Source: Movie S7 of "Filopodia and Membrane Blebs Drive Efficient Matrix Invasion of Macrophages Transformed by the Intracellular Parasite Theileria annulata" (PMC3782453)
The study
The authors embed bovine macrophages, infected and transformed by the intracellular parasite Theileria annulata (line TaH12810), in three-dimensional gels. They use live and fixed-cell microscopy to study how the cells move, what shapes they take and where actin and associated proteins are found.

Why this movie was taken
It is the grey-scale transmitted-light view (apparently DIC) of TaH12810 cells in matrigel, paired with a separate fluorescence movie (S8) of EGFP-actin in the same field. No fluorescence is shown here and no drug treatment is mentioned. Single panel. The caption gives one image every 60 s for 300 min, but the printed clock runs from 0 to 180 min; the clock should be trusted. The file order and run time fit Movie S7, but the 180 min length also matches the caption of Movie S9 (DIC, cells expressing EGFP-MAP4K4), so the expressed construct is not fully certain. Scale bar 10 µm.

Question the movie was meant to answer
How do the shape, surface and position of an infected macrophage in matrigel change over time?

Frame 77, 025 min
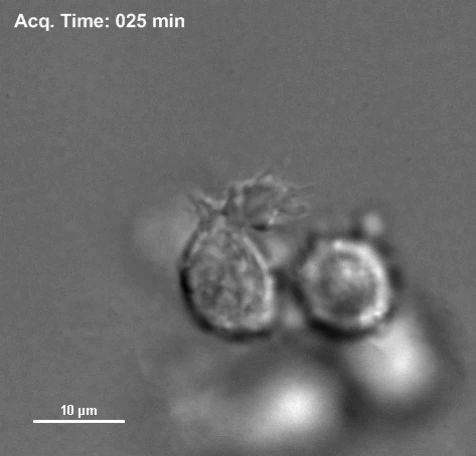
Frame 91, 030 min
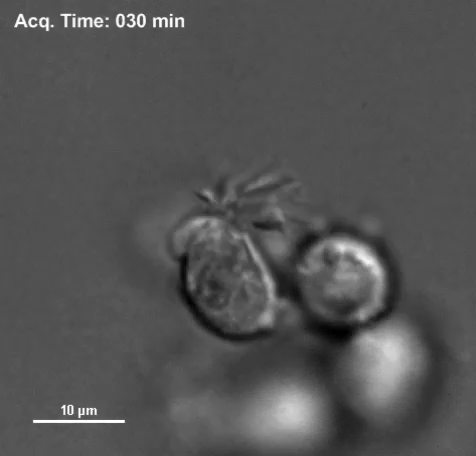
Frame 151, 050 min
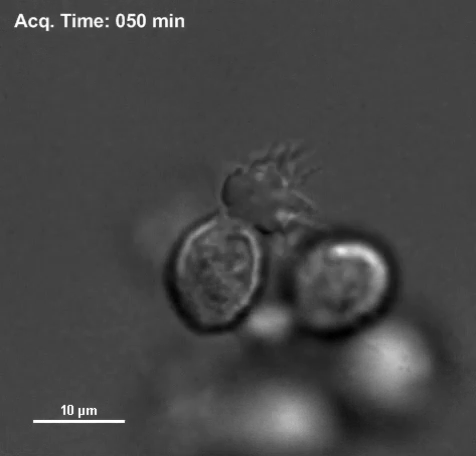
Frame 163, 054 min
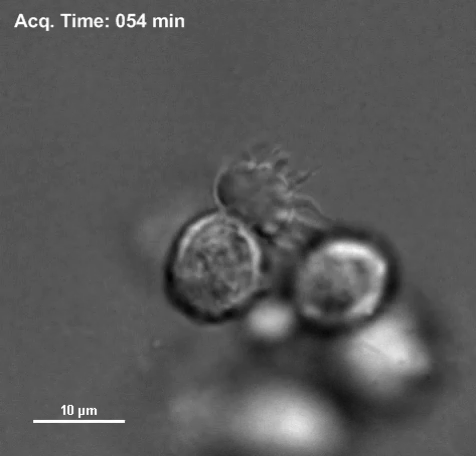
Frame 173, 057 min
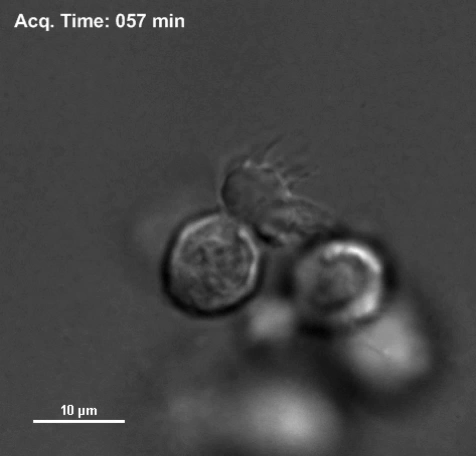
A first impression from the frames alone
The neighbour may be emptying into its own deeper lobe, repeating what the isolated macrophage does. The notes treat the neighbour's narrowing as rounding or loss of focus, and leave the owner of the blurred bead unclear. Read in order, the two are linked. A blurred bead sits beside the neighbour from the first minutes, is distinct by 41 min, widens by 54-61 min and becomes a large ring-shaped body by about 122-141 min. Over the same period the neighbour's in-focus outline falls, by my rough estimate, from about 9-10 µm near 72 min to 6-7 µm near 141 min and about 4 µm at 175-180 min. From about 164 min a bright stalk runs from the shrinking ring into the blurred body. The isolated cell shows the same sequence of projections, smooth rounding, growing lobe and shrinking knob. Inference: emptying a rounded body through a narrow neck may be a shared way of moving in this gel, not a peculiarity of one cell. A sinking neighbour beside an unrelated deep cell would look similar.

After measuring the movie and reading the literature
Neighbour cell probably also squeezes into a pocket
One cell beside the filmed one probably also squeezes out of a round pocket of gel into a deeper one, which would be one more example of the stepwise movement that the paper already counts in 38% of its cells.

What cannot be tested comes first: this is one focal plane, so nobody can show from it that the neighbour and the blurred body are one cell, or measure volume passing between them. The EGFP ratio was also erratic on the isolated cell, where emptying is plainly visible.

The macrophages in this gel move in jumps. A cell pushes a front lobe through a narrow opening, its contents follow, and the rear contracts. The question was whether the one neighbour in this field does what the isolated cell does.

The observation holds for that neighbour. Its outline narrows from 9.8 µm at 25 min to 4.0 µm at 177 min, with forward and backward tracking in agreement. The isolated cell's knob, the visible control, shrinks from 10.0 to 5.6 µm by the same kind of fit. The blurred bead grows to about 118 min and then its measurable area falls; a stalk appears late at the ring's lower edge.

Whether material moves between them is probable, not proven. Six directions were compared around a fixed ring centre in the EGFP-actin movie. Relative signal rose by 0.31 down-left and 0.40 straight down, but only 0.03 to the right and up-right. Symmetric blurring would not do that. Against this, the largest gain is straight down, signal at the bead itself plateaus after 73 min on an arc equally far from the isolated cell, and the neighbour's rim loses about a third of its sharpness while the isolated cell's knob stays crisp. Some sinking is therefore likely along with emptying.

An earlier event was overlooked. At 0-20 min an EGFP-bright body at lower right collapses onto the neighbour, which widens from 7.6 to 9.6 µm. The neighbour was probably finishing one step before starting another, though spherical volumes do not balance and a separate sinking cell remains possible.

This is not new biology. The paper names the mode saltatory, counts it in 38% of 147 cells, describes the hourglass neck and draws the transfer model. One independent cell in S6 also moves out of plane leaving a shrinking in-focus rear; the cell in S9/S10 completes no transfer in 2-36 min. Figure 2B includes the neighbour unmarked. So the general inference, that this is a shared way of moving, is the authors' own counted result; my evidence adds at most one more cell, at about 0.75. The mechanism driving it was not tested here.

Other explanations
(1) The neighbour sinks or tilts as a whole, with an unrelated deep cell beside it, about 0.15. For: rim sharpness falls 12.0 to 7.8; strongest EGFP gain is straight down; one plane only. Against: a small bright-edged ring remains rather than a growing blur; EGFP gain is one-sided; contact and stalk.
(2) It shrinks in place while another labelled cell arrives below, about 0.05. For: nothing excludes it in one plane. Against: matched timing, no fragments seen.
(3) The bead belongs to the isolated cell, about 0.03. For: it starts between the two. Against: that cell's contents go to its upper lobe; the bead ends against the ring.
(4) Focus drift or display artefact, about 0.02. For: S8 background rises 8.5 to 38. Against: isolated cell sharp throughout.
(5) First step only: the lower-right body is a separate cell that sank, about 0.25. For: a bright blur stays there to 180 min; volumes do not balance. Against: regional EGFP falls 151 to 55 there while the neighbour stays 105-116, and the diffuse peak then lies on the neighbour.

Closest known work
Nearest: PMC3782453 (source, opened): same line, gel and hourglass transfer. Left as new: only that this one unmarked neighbour probably does it, perhaps twice. PMC6627020 (opened, passages): HT1080 cells in collagen and microdevices, stop-and-go pore passage with nuclear recoil; differs in cell type and in its nuclear readout. PMC5354600 (opened, passages): infected-cell protrusive structures; no lobe-to-lobe transfer in the passages found. PMC2987823, PMC4522647 (abstract openings only): invasiveness of Theileria-infected cells, and leader-bleb migration of confined cells.

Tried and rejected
First circle tracker failed on the neighbour from a wrong start, rerun in a check. Gaussian EGFP fits at about 46-120 min were captured by the isolated cell's halo. Adaptive threshold of the lower-right body gave meaningless constant areas. The EGFP knob/lobe positive control was erratic, so a six-direction test and an equal-distance arc were added; the arc gives a rise at the bead by 73 min and then a plateau. Volume balance was not testable. Opening S14 was refused.

